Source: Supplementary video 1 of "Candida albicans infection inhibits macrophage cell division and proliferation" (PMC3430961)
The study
The authors use live-cell video microscopy of J774.1 mouse macrophages, cultured alone or with the fungal pathogen Candida albicans, to study the dynamics of macrophage mitosis.

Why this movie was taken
It is an example recording of one macrophage, marked by a white arrow in the first frame. Grey is the transmitted-light image. Red is LysoTracker Red, which labels acidic compartments. Green is FITC, used to stain C. albicans before it was added to the macrophages (3 fungi per macrophage in the general protocol). The text introduces this movie alongside the cultures without C. albicans, but green cells are visible; their strain and treatment (live, UV-killed or mutant) are not stated for this movie. Single panel, 37 °C. The printed clock runs from about 00:18:57 to 01:58:35 (h:min:s). The methods give 1 min intervals, but the file has 245 frames, about 24 s of clock time each on average. Scale bar 10 µm.

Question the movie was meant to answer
What does the arrowed macrophage do over the recording, in shape, contents and cell number, and when?

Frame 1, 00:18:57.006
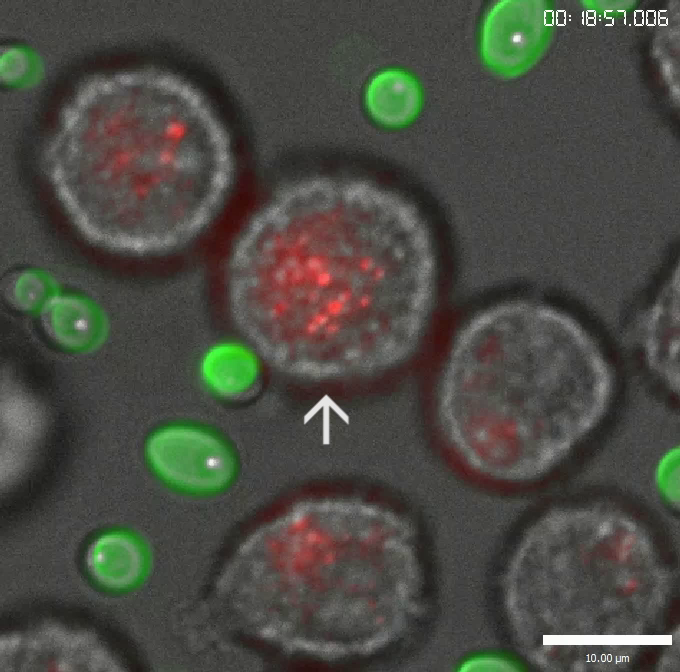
J774.1 macrophages are phagocytes that still divide. They take particles into phagosomes, which normally mature by fusing with acidic endosomes and lysosomes, the compartments LysoTracker accumulates in. As a line they also proliferate, so a cell must at times round up, segregate its chromosomes and share out its organelles while prey lies within reach. The recording asks what the arrowed cell does with its shape, contents and number.

At this point it is a single, nearly spherical cell about 16 µm across, with many acidic vesicles massed through its centre and one side and few on the opposite side. That sparse region may hold the nucleus, but no nuclear outline or chromosomes can be made out. Roundness alone does not show mitosis, since several neighbours are round too.

No Candida is visible inside it. One FITC-stained yeast lies against its edge, apparently touching but not enclosed, so binding may have begun. Unstained crescents beside it and beside other yeasts point in different directions and look like the same cell's outline slightly displaced, so the yeasts probably moved between the transmitted-light and FITC exposures; they are not evidence of buds or of live fungi. The fungi are in yeast form, without hyphae; one is a stained mother–bud pair, probably already formed at staining.

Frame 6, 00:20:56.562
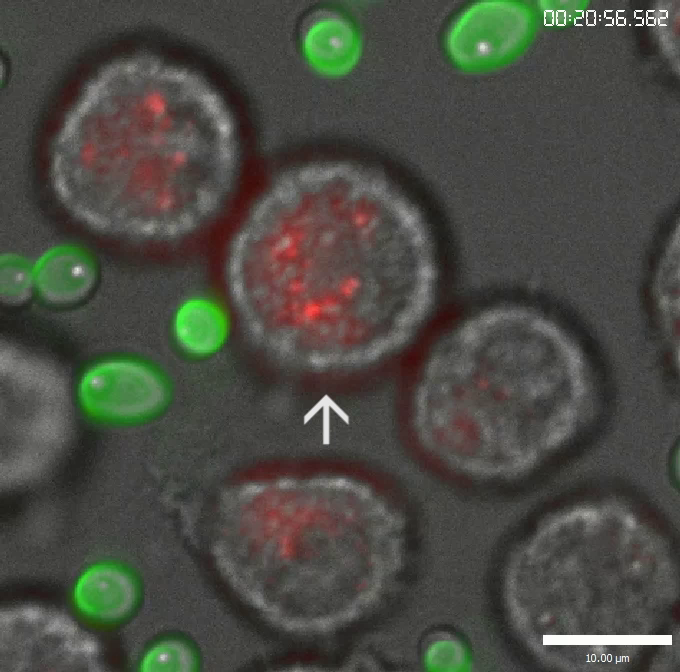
The arrowed macrophage stays single and round, about 16 µm across, while its LysoTracker-positive vesicles rearrange within two minutes. They now form a loose arc along one side, around a centre with less label, and the vesicle-poor zone opposite looks wider. Motors carrying lysosomes along microtubules could do this, as could slight cell rotation or a focus shift. No chromosomes, furrow or elongation are visible, so mitosis remains unproven.

The yeast at its edge has slid about 4 µm along the cell without being enclosed. Candida yeasts are not motile, and the other fungi shift too, so drift is likely and the earlier suggestion of binding is weakened.

The macrophage below is the more active one: it extended a thin process toward the large oval yeast about a minute in, but the yeast then moved away, leaving only ruffled membrane. This is probably actin-driven probing, and no uptake occurred.

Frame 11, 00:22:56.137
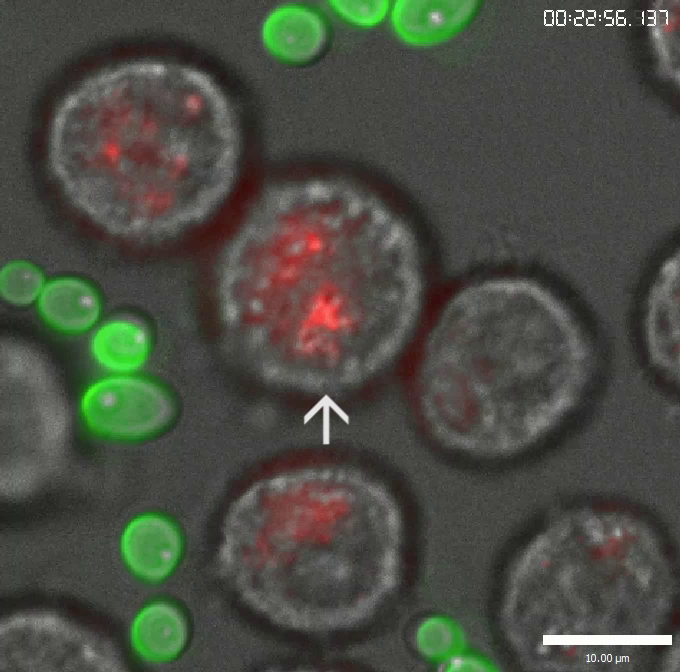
The arrowed macrophage keeps drawing its acidic vesicles together. Over two minutes the loose arc closes into a dense patch on one side of the centre, with a looser group beside it, while the opposite zone stays poor in LysoTracker. The patch is already forming after a minute and then tightens, which fits dynein-driven gathering near the centrosome, though cell rotation could contribute. The cell remains single and round with no furrow, so division is still unproven.

Its yeast neighbour leaves, moving about 7 µm within a minute to lie against the large oval yeast, so no firm attachment had formed. Because the fungi move in different directions, Brownian motion and local currents explain this better than the uniform drift suggested earlier. Unstained crescents again flank the yeasts that shift, as expected if they move between the transmitted-light and FITC exposures.

The macrophage below pulls in its ruffled side and rounds up, ending its failed probe.

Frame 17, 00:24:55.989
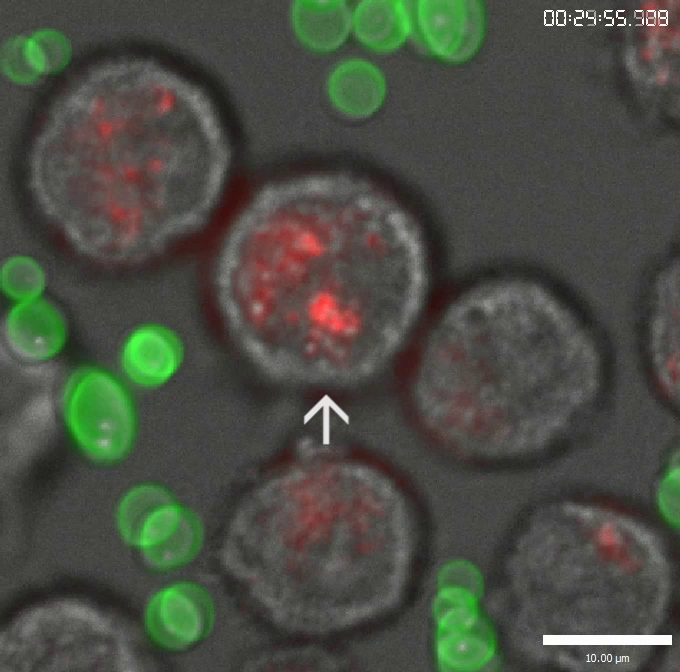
The arrowed macrophage now holds its acidic vesicles in two stable groups: a compact, bright LysoTracker patch near the centre and a looser cluster along one flank, about 5 µm apart. The pattern persists through these two minutes, so gathering has largely given way to holding, probably by microtubule motors. Two groups could hint at sorting around spindle poles, but no spindle, chromosomes, elongation or furrow is visible, and interphase clustering explains them equally well.

The macrophage below has not stopped probing, as I suggested earlier: within two minutes it pushes out small ruffles or blebs toward the arrowed cell and on the side facing the yeasts, probably through renewed cortical actin and myosin activity. It captures nothing.

The large oval yeast swings round by roughly a quarter turn within a minute, as expected of an unattached cell. The overlapping yeast outlines are blended successive positions, not new buds.

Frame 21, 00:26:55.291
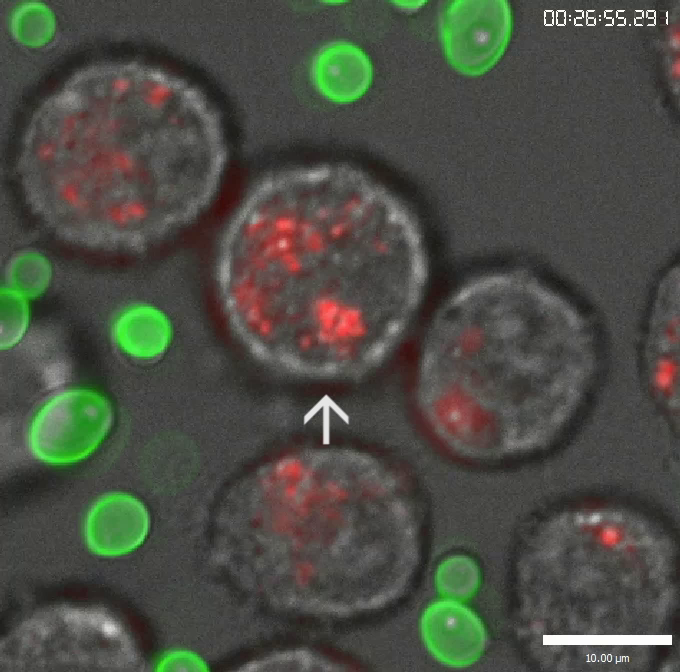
The arrowed macrophage keeps its acidic vesicles in two groups, and the division between them sharpens. The compact LysoTracker-positive patch stays put while the flank group resolves into separate puncta, some toward the cell's far edge, leaving a clearer vesicle-poor band between. Their brightest parts now lie about 8 µm apart, up from 5. Microtubule motors probably reposition the vesicles, and a spindle could exclude them from the band, but a small focus change or rotation would look similar. The cell stays round, about 16 µm across, without visible chromosomes or a furrow.

The touching neighbour also gains a distinct acidic patch over these two minutes, so vesicle clustering alone is not evidence of mitosis. The macrophage below withdraws its small protrusion toward the arrowed cell, and its pointed side facing the yeasts becomes rounder, consistent with cortical actomyosin contraction. The nearby yeasts shift and the large oval one turns, still free of capture by these cells.

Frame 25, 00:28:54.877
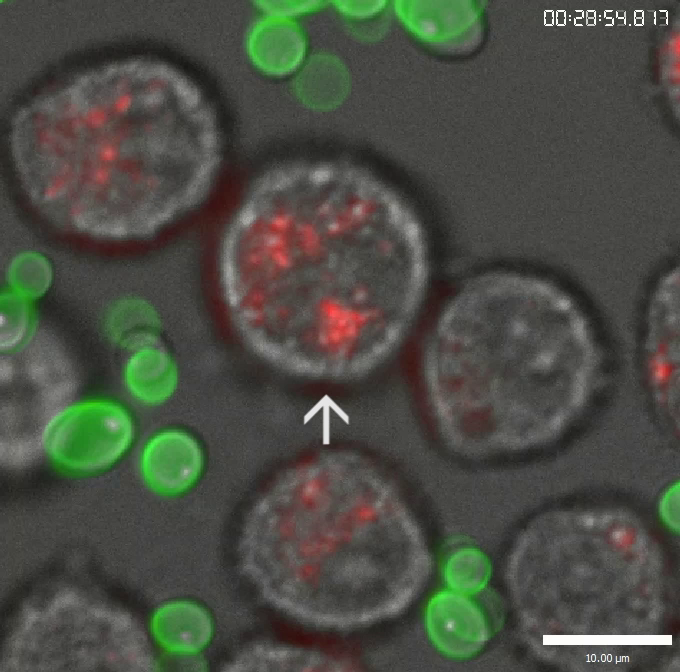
The arrowed macrophage keeps its acidic vesicles in two groups, with the compact patch almost unmoved and the brightest parts roughly 7–8 µm apart. The flank group thins toward the compact patch, while puncta on its other side form a clearer cluster. Microtubule motors probably hold the overall pattern while individual vesicles shuffle. The cell stays round, about 16 µm across, without visible chromosomes, elongation or a furrow, so it could still be in interphase.

The touching neighbour's acidic patch fades steadily over these two minutes, so the gain I noted was transient. Its vesicles may have dispersed, left the focal plane or lost acidity.

The macrophage below withdraws its ruffled side and becomes more compact, probably through cortical actomyosin contraction. One yeast has moved about 6 µm closer to it, but the cell extends nothing to capture it. The mother–bud pair swings round as one unit, so it remains joined, and now lies against that macrophage's opposite edge, with no cup around it.

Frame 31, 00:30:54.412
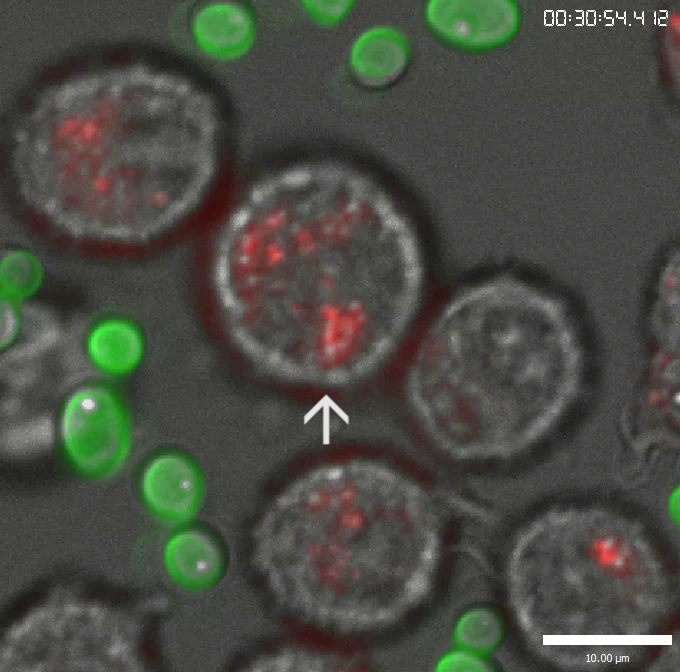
The arrowed macrophage still holds its acidic vesicles apart. The compact LysoTracker-positive patch barely moves, while the other group spreads into an arc of separate puncta beneath the opposite cortex, leaving the middle poorer in label. Motor transport outward would explain this, and a spindle or nucleus could occupy the cleared region. No chromosomes, elongation or furrow is visible, so the cell's stage remains open.

The macrophage below rounds up in the first minute, then in the second it appears to send out thin, curved processes several micrometres long on the side where the mother–bud pair had rested. They are probably actin-based ruffles seen edge-on or filopodia; retraction fibres fit less well because that edge has not withdrawn. The pair moves about 5 µm away in the same minute, so its contact was not firm and the probe captures nothing.

The macrophage beyond that pair gains a brighter acidic patch, mostly in the second minute, through vesicle gathering, acidification or a focus change. Another round macrophage doing this again argues against reading clustering as mitosis.

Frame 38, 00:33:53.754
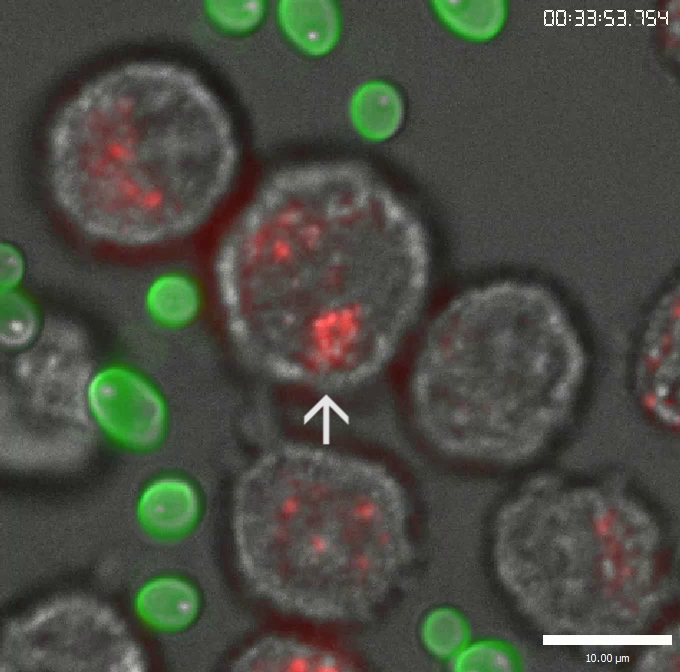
The arrowed macrophage keeps its polarised vesicle layout while its cortex becomes more active. The compact LysoTracker patch barely moves, and its brightest part stays about 7 µm from the opposite group. That group draws in from an arc to a smaller cluster, probably through motor transport, though a focus change could dim the rest. The outline becomes slightly angular, with a small ring-like fold or vesicle beneath the cortex far from the patch, perhaps ruffling or macropinocytosis. No chromosomes, elongation or furrow appear, so mitosis remains unproven.

The macrophage below loses its thin processes within a minute, then ruffles on the opposite side and sends a small protrusion toward the arrowed cell, so its actin-driven probing shifts around the cell. Its acidic vesicles scatter into separate puncta. The macrophage beyond spreads its compact patch into a band, so that clustering was transient, unlike the arrowed cell's.

One small yeast moves about 5–6 µm to within 2 µm of the arrowed cell, mostly in the last minute, but no cup forms.

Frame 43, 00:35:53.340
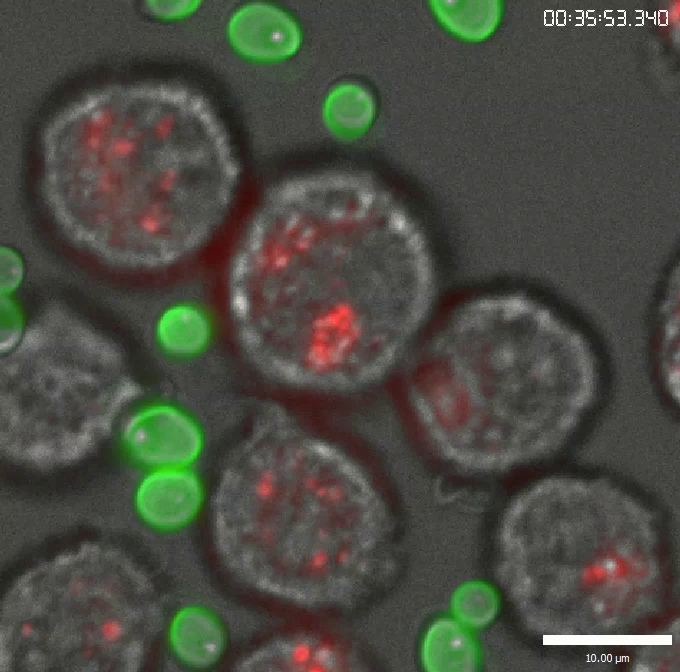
The arrowed macrophage keeps its acidic vesicles polarised and recovers a smooth, round cortex, so the angular outline was transient. Its compact LysoTracker patch stays in place, while the opposite group spreads into an arc beneath the cortex. A smooth, vesicle-poor area on the remaining side shows best after the first minute and is probably the nucleus, though no envelope or chromosomes can be resolved. That would favour interphase, but mitosis stays open; there is no furrow.

The touching neighbour regains a diffuse acidic zone near their contact, so loss of acidity looks less likely than movement out of focus or dispersal. The macrophage beyond it gathers its band into a patch again, mostly in the second minute.

The macrophage beside the large oval yeast pushes out a pointed ruffle that reaches it in the second minute, as that yeast shifts against another. This is probably actin-driven probing, perhaps with weak adhesion; no cup encloses the yeast. The macrophage below extends a blunt protrusion toward the arrowed cell.

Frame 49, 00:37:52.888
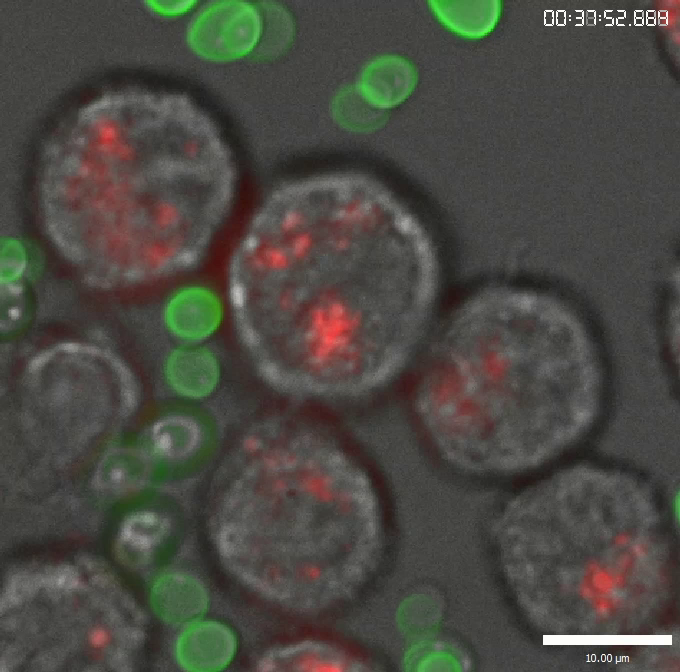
The arrowed macrophage keeps its acidic vesicles polarised, but the compact LysoTracker patch loosens from a dense block into a more ragged cluster, mostly in the second minute. The opposite arc gathers into larger puncta, probably by motor transport or vesicle clustering. The smooth, vesicle-poor area persists, supporting a nucleus there, though no envelope or chromosomes are resolved. The cell stays round without a furrow. A small yeast moves close to its edge, but no cup forms.

The macrophage beside the large oval yeast withdraws its pointed ruffle and rounds in the first minute, so the probe failed to capture. In the second, its outline shrinks to a bright arc and a pale, poorly bounded zone appears beside it. It may be spreading a thin lamella or shifting in depth. The nearby yeasts dim with bright, ring-like interiors, more likely leaving focus than being digested.

The macrophage below retracts its blunt protrusion within a minute. The touching neighbour's diffuse acidic zone resolves into puncta, consistent with vesicle movement or refocusing.

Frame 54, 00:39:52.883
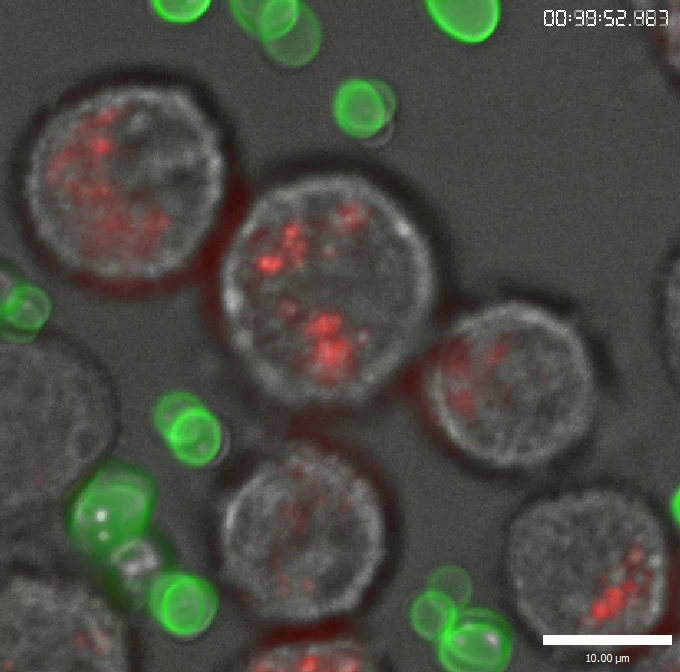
The arrowed macrophage keeps its acidic vesicles polarised but partitions them more finely. The compact LysoTracker patch, already loosening, resolves into two or three adjoining clumps, and the opposite arc condenses into two separate clusters, probably through motor transport and clustering or fusion. The smooth, vesicle-poor area persists, again favouring an interphase nucleus. The cell stays round, about 16 µm across, without a furrow. The small yeast near its edge moves steadily away, so that approach led to no uptake.

The touching neighbour contracts from about 14 to 13 µm and separates from the macrophage beyond, whose patch stretches into a band along its cortex. The macrophage below also rounds up and draws back, probably by actomyosin tension, as its label dims.

The macrophage beside the large oval yeast now shows a broad, smooth, granule-poor profile within a minute, so refocusing or a large bleb explains the pale zone better than the thin lamella I suggested. The yeast remains against it, without a cup.

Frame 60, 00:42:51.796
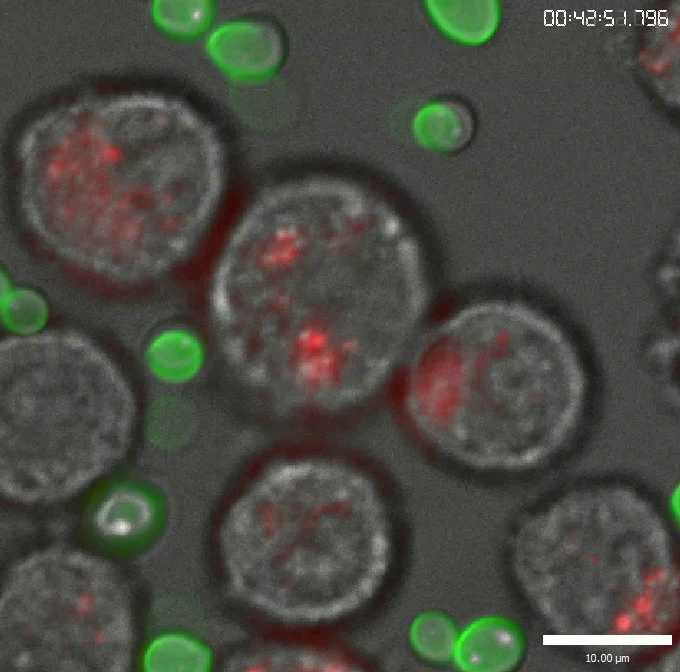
The arrowed macrophage keeps its acidic vesicles split between two sites but simplifies one of them: of the two clusters opposite the compact patch, one tightens and the other fades over about two minutes. Motor-driven merging or loss of focus could explain this. The smooth, vesicle-poor area persists, and the cell stays about 16 µm across without chromosomes or a furrow, so interphase remains likelier but unproven.

The touching neighbour pushes a blunt bulge toward the arrowed cell in the second minute, while its acidic vesicles build steadily into a dense patch at their contact. It is probably polarising actin and lysosome transport toward that side, although contact need not be the cause.

The macrophage beside the large oval yeast regains a sharp, granular outline, so refocusing now explains its smooth profile better than a bleb. That yeast stays close but lacks a cup or acidic ring. Another yeast moves about 6 µm, ending near the arrowed cell without uptake.

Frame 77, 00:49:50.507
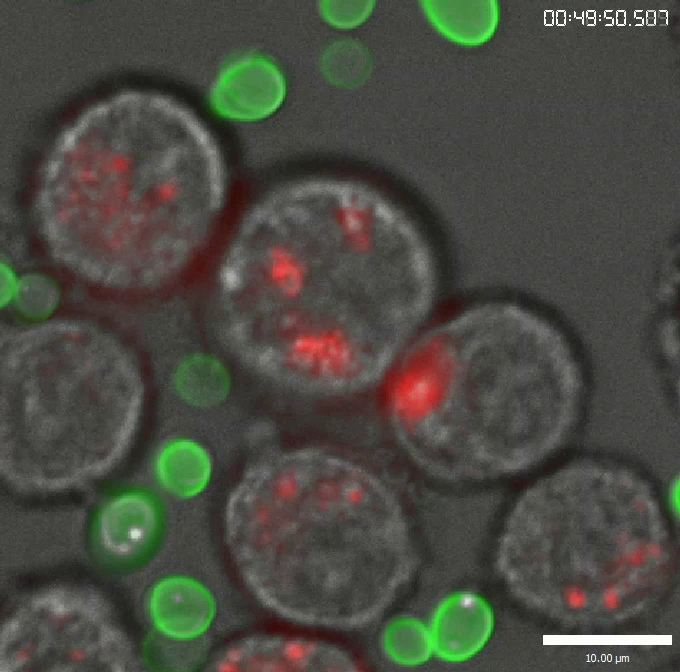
The arrowed macrophage now arranges its acidic vesicles in three groups around a smooth, vesicle-poor area, as expected if organelles are packed around an interphase nucleus. The cluster that had faded returns gradually over the second half of these seven minutes, so temporary loss of focus or dispersal explains its fading better than the merging I suggested. The largest group, formerly the compact patch, spreads sideways beneath the cortex, probably through microtubule transport. The cell stays round, about 16 µm across, without chromosomes or a furrow.

The touching neighbour concentrates LysoTracker-positive vesicles at their contact: its patch fluctuates at first, then brightens and reaches the cell edge in the last three minutes. It is probably polarising lysosomes there; no transfer is visible.

The macrophage below loses visible label within two minutes, then regains scattered puncta beside a rounded, probable nucleus as it widens and ruffles. Vesicle movement or refocusing could explain this. A yeast drifts through the gap between the cells uncaptured.

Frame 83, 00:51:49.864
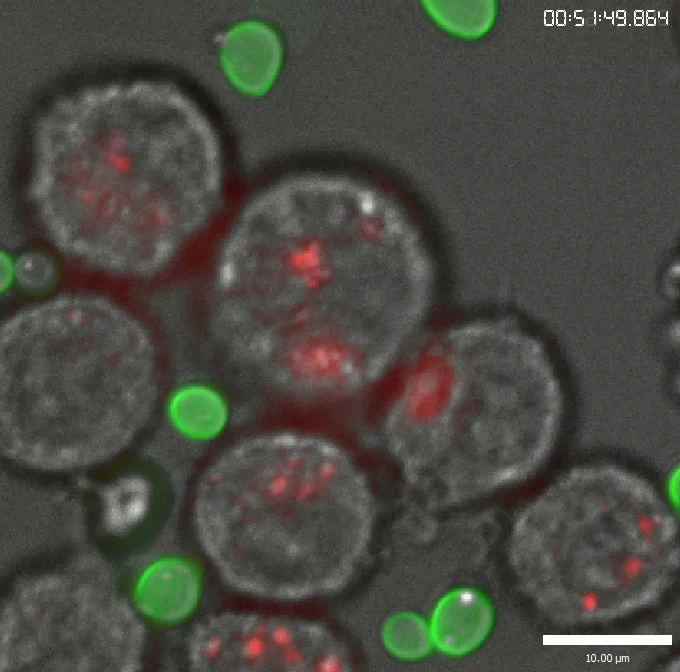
The arrowed macrophage keeps its acidic vesicles packed around a smooth, probable nuclear area, but shifts the balance among its three groups. The middle cluster moves about 2 µm inward, mostly in the second minute. The one opposite the largest group dwindles to a faint remnant, and the largest group blurs. Motor transport could move the middle cluster, while focus change may explain the fading. The cell stays round, about 16 µm across, without chromosomes or a furrow.

The touching neighbour's dense LysoTracker patch dims, separates slightly from the contact and becomes a compact oval, so its polarisation there is weakening. Its outline grows uneven as thin, veil-like ruffles appear between it and the macrophage below. Either cell could be making them, probably through actin assembly. The macrophage below widens in the first minute, then rounds up and shifts about 2–3 µm away from those ruffles, probably by cortical contraction.

A yeast drifts about 4–5 µm toward the arrowed cell, with no uptake. One oval yeast in open medium now carries a FITC-free knob about 1 µm across. Wall made after staining would lack FITC, so this fungus is probably alive and starting a bud or germ tube.

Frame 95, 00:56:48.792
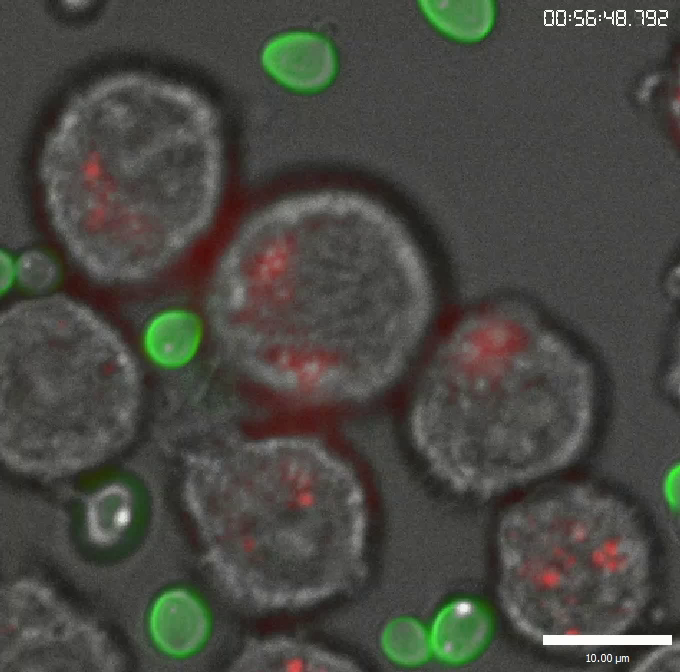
The arrowed macrophage pushes its acidic vesicles to one side of a wide central area. Its layout holds for about four minutes, with the middle cluster creeping outward. In the last minute that cluster loosens about 2–3 µm from its former place, the largest group flattens along the cortex and the faint remnant disappears. In the same minute faint, roughly parallel striations appear across the cleared centre. A spindle, whose aligned microtubules would also exclude organelles, explains both changes better than a nucleus coming into focus, so the cell may be in mitosis. Transmitted light cannot identify the fibres, and no chromosomes, elongation or furrow is visible.

The touching neighbour absorbs the veil-like ruffles within two minutes, suggesting they were its own. Its LysoTracker patch then travels around the cell away from the first contact, ending beside a new blunt bulge, so either the cell rotates or its lysosomes repolarise.

The macrophage below becomes angular over the last two minutes and sends thin ruffles toward a yeast in the gap, probably by actin assembly. The yeast moves about 5 µm away, beside the arrowed cell, uncaptured. The free yeast's FITC-free knob turns with it as it tumbles, so the knob is attached.

